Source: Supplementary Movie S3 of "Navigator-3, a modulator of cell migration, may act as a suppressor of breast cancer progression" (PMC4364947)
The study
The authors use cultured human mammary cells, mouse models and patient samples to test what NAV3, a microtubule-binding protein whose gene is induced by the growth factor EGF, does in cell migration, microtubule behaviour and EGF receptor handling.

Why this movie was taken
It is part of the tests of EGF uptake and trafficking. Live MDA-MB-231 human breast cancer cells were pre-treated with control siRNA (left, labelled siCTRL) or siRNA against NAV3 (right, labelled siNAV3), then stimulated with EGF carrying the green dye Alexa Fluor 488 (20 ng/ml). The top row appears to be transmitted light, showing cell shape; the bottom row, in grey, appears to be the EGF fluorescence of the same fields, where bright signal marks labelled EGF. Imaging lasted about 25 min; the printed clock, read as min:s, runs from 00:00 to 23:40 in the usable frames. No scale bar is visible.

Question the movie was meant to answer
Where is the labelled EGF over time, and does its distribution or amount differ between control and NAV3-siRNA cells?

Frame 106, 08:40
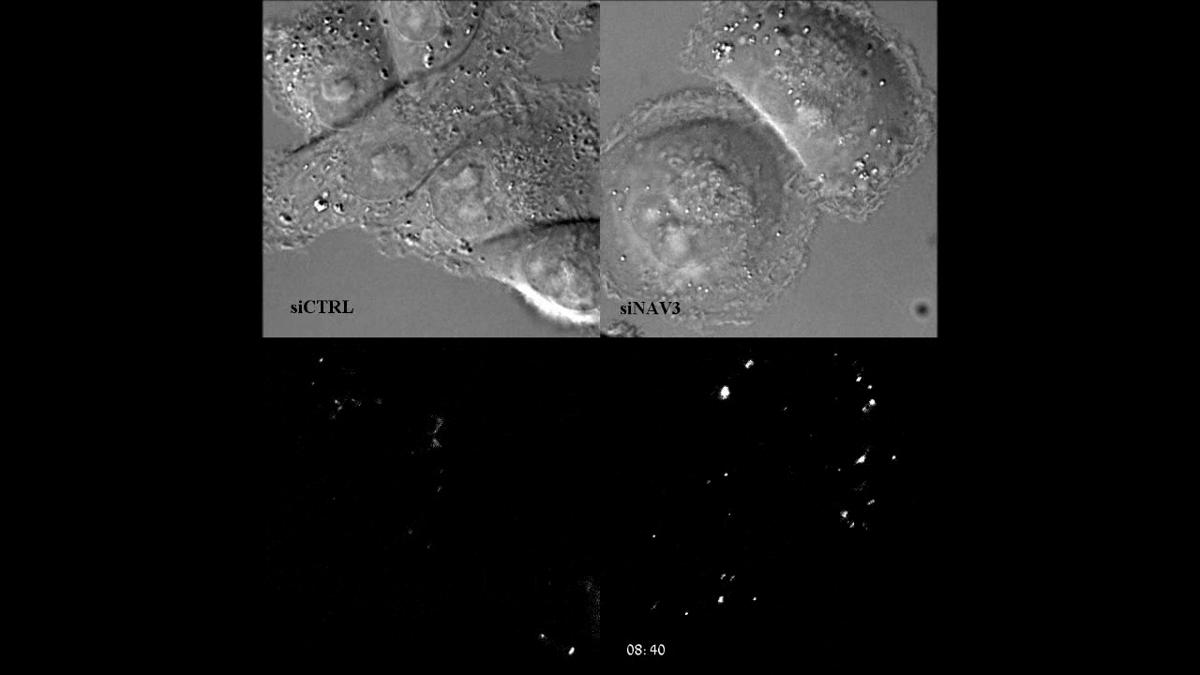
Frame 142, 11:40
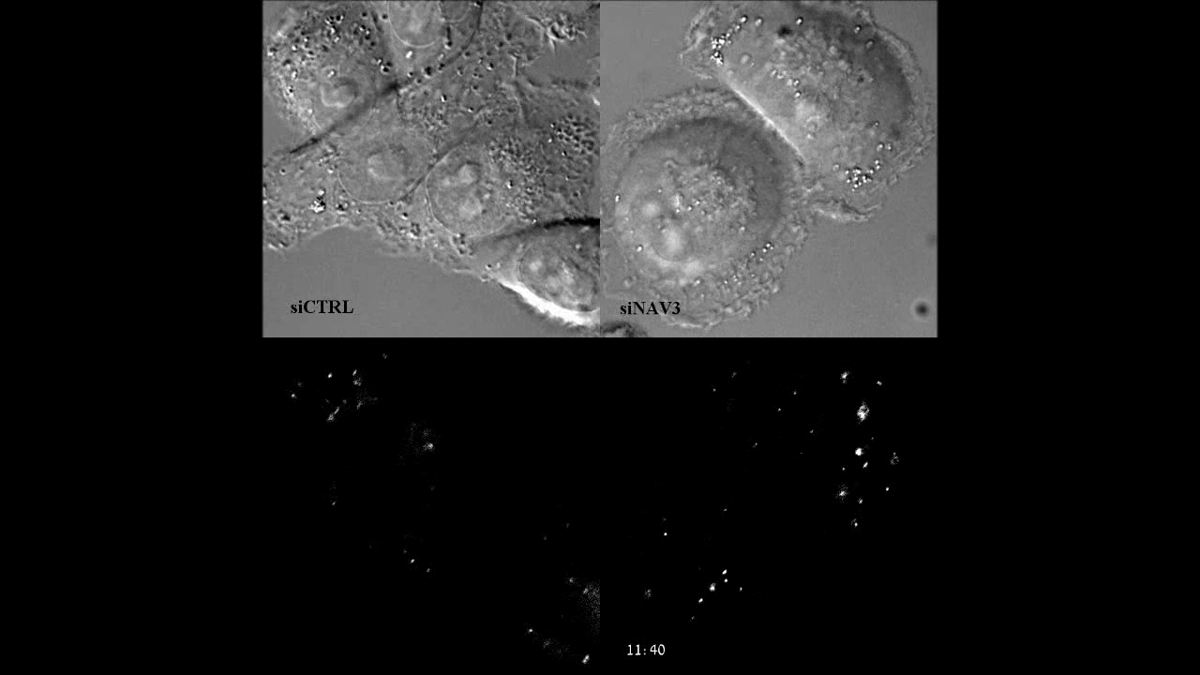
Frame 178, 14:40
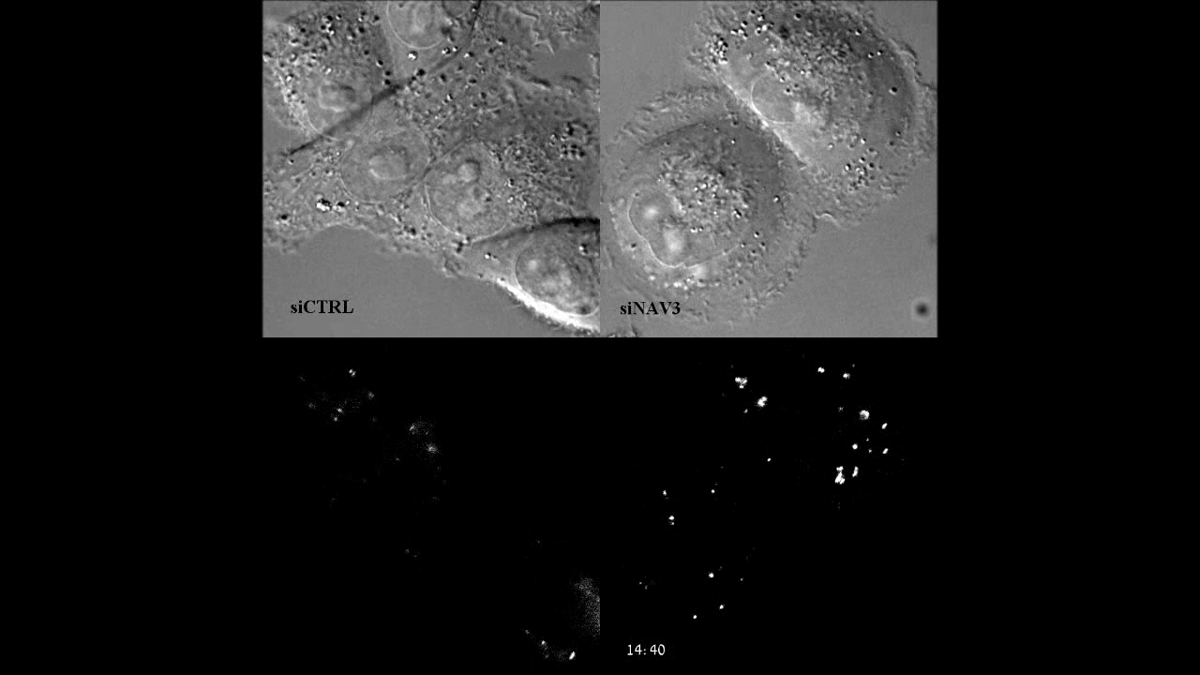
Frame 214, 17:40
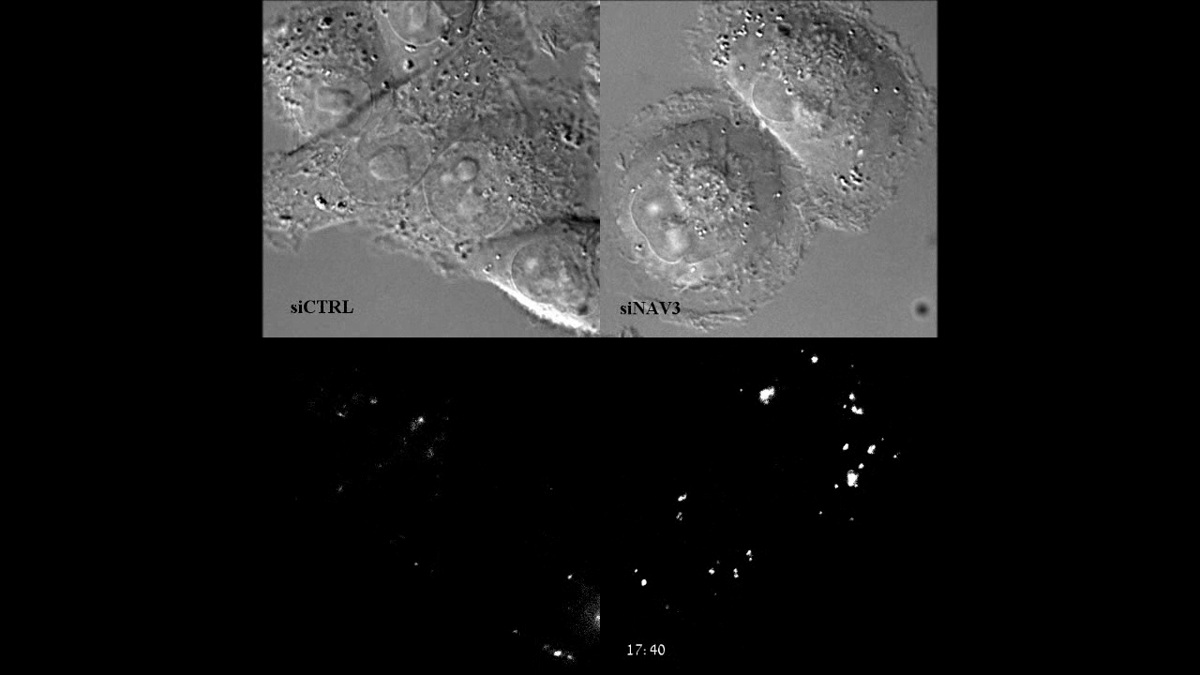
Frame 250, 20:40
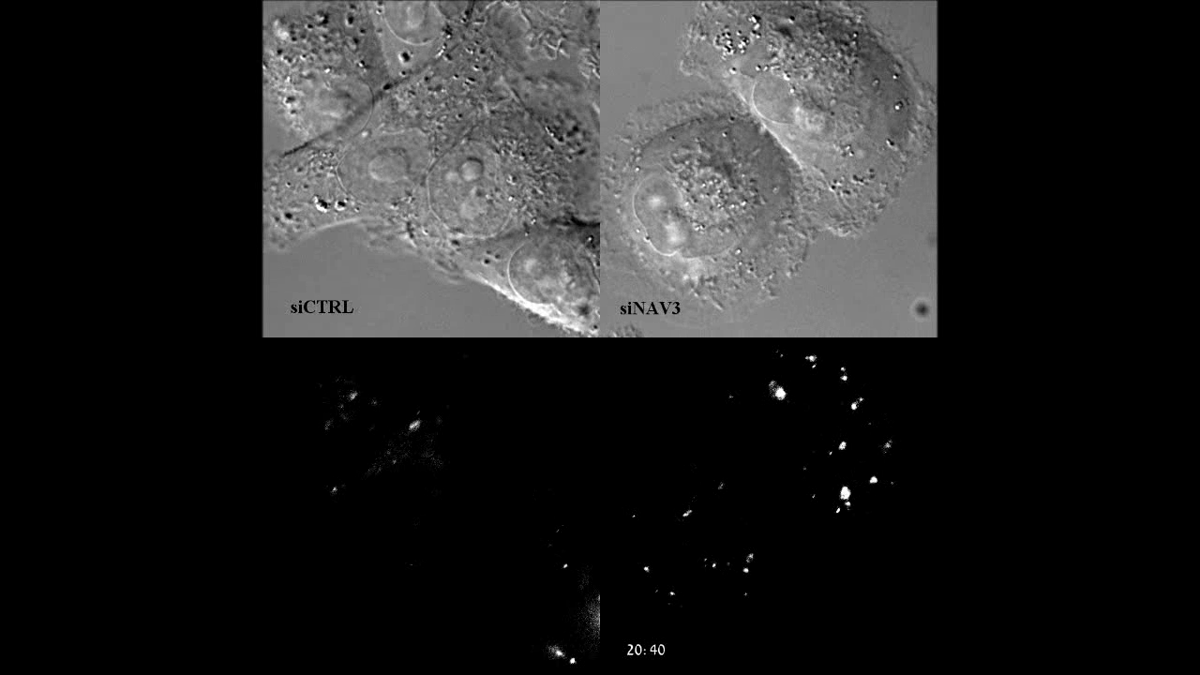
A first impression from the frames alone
EGF carriers advance early, then stay in a curved row short of the nucleus for about 15 min. In the frames, the far-side carriers leave the rim and move inward until about 08:30. From then to 23:40 they keep an arc parallel to the cell edge, with only small inward shifts, while individual bodies split, meet and slide along it. Known: EGF endosomes often continue toward the cell centre on microtubules. Inference: carriers may reach a boundary where actin-driven drift ends and microtubule capture is inefficient, possibly because NAV3 is reduced, or they may be large bodies held by a dense cytoplasmic zone. Control EGF gathers beside nuclei over the same time, and the lower siNAV3 cell has nuclear-edge spots, so the arrest may belong to this one cell.

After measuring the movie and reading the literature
EGF vesicles drift inward, then hold a band
In one NAV3-depleted cell, EGF-filled vesicles moved in from the edge, slowed but did not clearly stop at 8.5 minutes, and then held a loose curved band from about 14 minutes; whether that band lies short of the nucleus, or has anything to do with NAV3, cannot be told from this movie.

When EGF binds its receptor, cells take it into vesicles that usually travel toward the nucleus. The first reader saw carriers in one NAV3-depleted cell advance until about 08:30, then stay in an arc short of the nucleus for 15 minutes, and suggested a transport boundary, possibly linked to NAV3.

Three tests this needs cannot be run: depth, a clear carrier-to-nucleus distance, and a control cell of the same shape. The claim rests on 1 of 2 siNAV3 cells.

What is seen: rim signal breaks into puncta that move inward and end in a loose curved band. Stage drift is absent and the cell edge steady. From about 14 min to the end the mean radius stays at 67–72 px. The band is real in this plane.

The timing is mixed. A two-segment fit breaks at 14.0 min and is far better than one at 8.5, and one carrier moves a further 24 px, roughly 4 µm, by 18.5 min. But results also went against simple continued drift. Before any refocus, inward speed halves after 8.5 min and almost vanishes for the brightest puncta. Only 2 of 4 followable carriers moved inward from 8.5 to 12.5 min, and 1 of 4 moved outward. Some 8–10 px of later shift falls across abrupt focus changes at 12.67 and 13.5 min. The fair statement is marked slowing near 8.5 min, some advance until at least 12, and a firm hold of about ten minutes.

"Short of the nucleus" is open: the nucleus appears only after refocus and its right edge has two readings, one of which has carriers touching it.

Nor can the hold be tied to NAV3. The lower siNAV3 cell's population slows too, though its tracked puncta still creep inward. Control puncta are nearly static, but without a visible advance, so they are not a matched comparison. The other two movies show no EGF. Lamellar flow lies outside the band, which gives no support to a flow boundary there; actin and microtubules were not labelled.

The paper reports long-lived, enlarged puncta and prints this field at 25 min without discussing position. The nearest work opened describes EGF vesicles joining a relatively immobile perinuclear cloud; another shows group inward movement within ten minutes.

Most likely (about 60%) this is ordinary endosome gathering in a rounded cell seen in one plane, with focus change a serious rival (about 25%). The cause is untested. Z-stacks with a nuclear label in shape-matched control and knockdown cells would decide.

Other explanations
1. Focus change or plane selection shaping much of the band and its timing (about 25%). For: DIC jumps at 12.67 and 13.5 min; 8–10 px of inward shift falls across them; new bright puncta appear in the 35° sector near 13.5 min. Against: slowing begins before the jumps; the band then stays constant for 10 min; one track crosses the jumps and moves to 18.5 min.
2. NAV3-dependent block where actin drift hands over to microtubules (about 7%). For: slowing after 8.5 min; slower, shorter microtubule growth and less acetylated tubulin in shNAV3 cells (Fig 4). Against: lamellar flow streaks lie outside the band, at about 110–135 px against 48–80 px; one carrier continues about 4 µm inward; the other siNAV3 cell's carriers continue inward. No label for actin or microtubules, no rescue, n = 1 cell.
3. Large bodies held by dense cytoplasm in this cell (about 8%). For: the brightest puncta slow most; the band follows the granular border. Against: the longest-tracked bright body keeps moving to 18.5 min.
4. Stage drift or cell retraction: rejected (dirt ≤0.1 px, body edge steady).

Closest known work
Nearest: PMC4930482 (passages opened). Endosomes form a relatively immobile perinuclear cloud plus a mobile periphery; after acute EGF, ligand vesicles join the cloud in controls and not after RNF26 loss. Same: inward move then low mobility. Differs: RNF26, other cell lines, nuclei outlined, many cells. Left as new here: only a ring-like shape in one NAV3-depleted cell, with nuclear distance unknown.
PMC7889693 (passages opened): dynein-dependent group movement of EGF endosomes to the perinuclear region within ten minutes. Same: group inward movement. Differs: volumetric imaging, other dose and cells.
PMC3447934 (passages opened; cited in the review file): paclitaxel leaves EGF quantum dots near the periphery, controls perinuclear. Same: altered microtubules and EGF carriers. Differs: stabilising drug, A549 cells, 60 min.
PMC3167862 (passages opened): early endosomes alternate runs and rests, dynein drives long inward moves. Differs: no EGF-pulse plateau.
PMC7737607 (search result only): motors for peripheral early and perinuclear late endosomes.

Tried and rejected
My first reading, that drift simply continued unchanged to 14 min, was narrowed: before the refocus the unweighted slope halves after 8.5 min and nearly vanishes for the brightest puncta. My first reading that the control cell also "advances and holds" was dropped: its puncta hardly travel. Stage drift and retraction rejected. Lower siNAV3 fit about the nuclear centre (break 5 min, at the range limit) and control-centre fit (21.75 min) are not interpretable. Carrier-to-nucleus distance abandoned because the outline is ambiguous. Three linking settings were tried; each leaves only 1–4 far-side carriers followable through 8.5–14 min, too few for a speed test. The linker does find the visible inward phase (2 of 2 carriers in >3 px at 4.5–8.5 min, loosest setting; 2 of 4 and 1 of 2 otherwise).

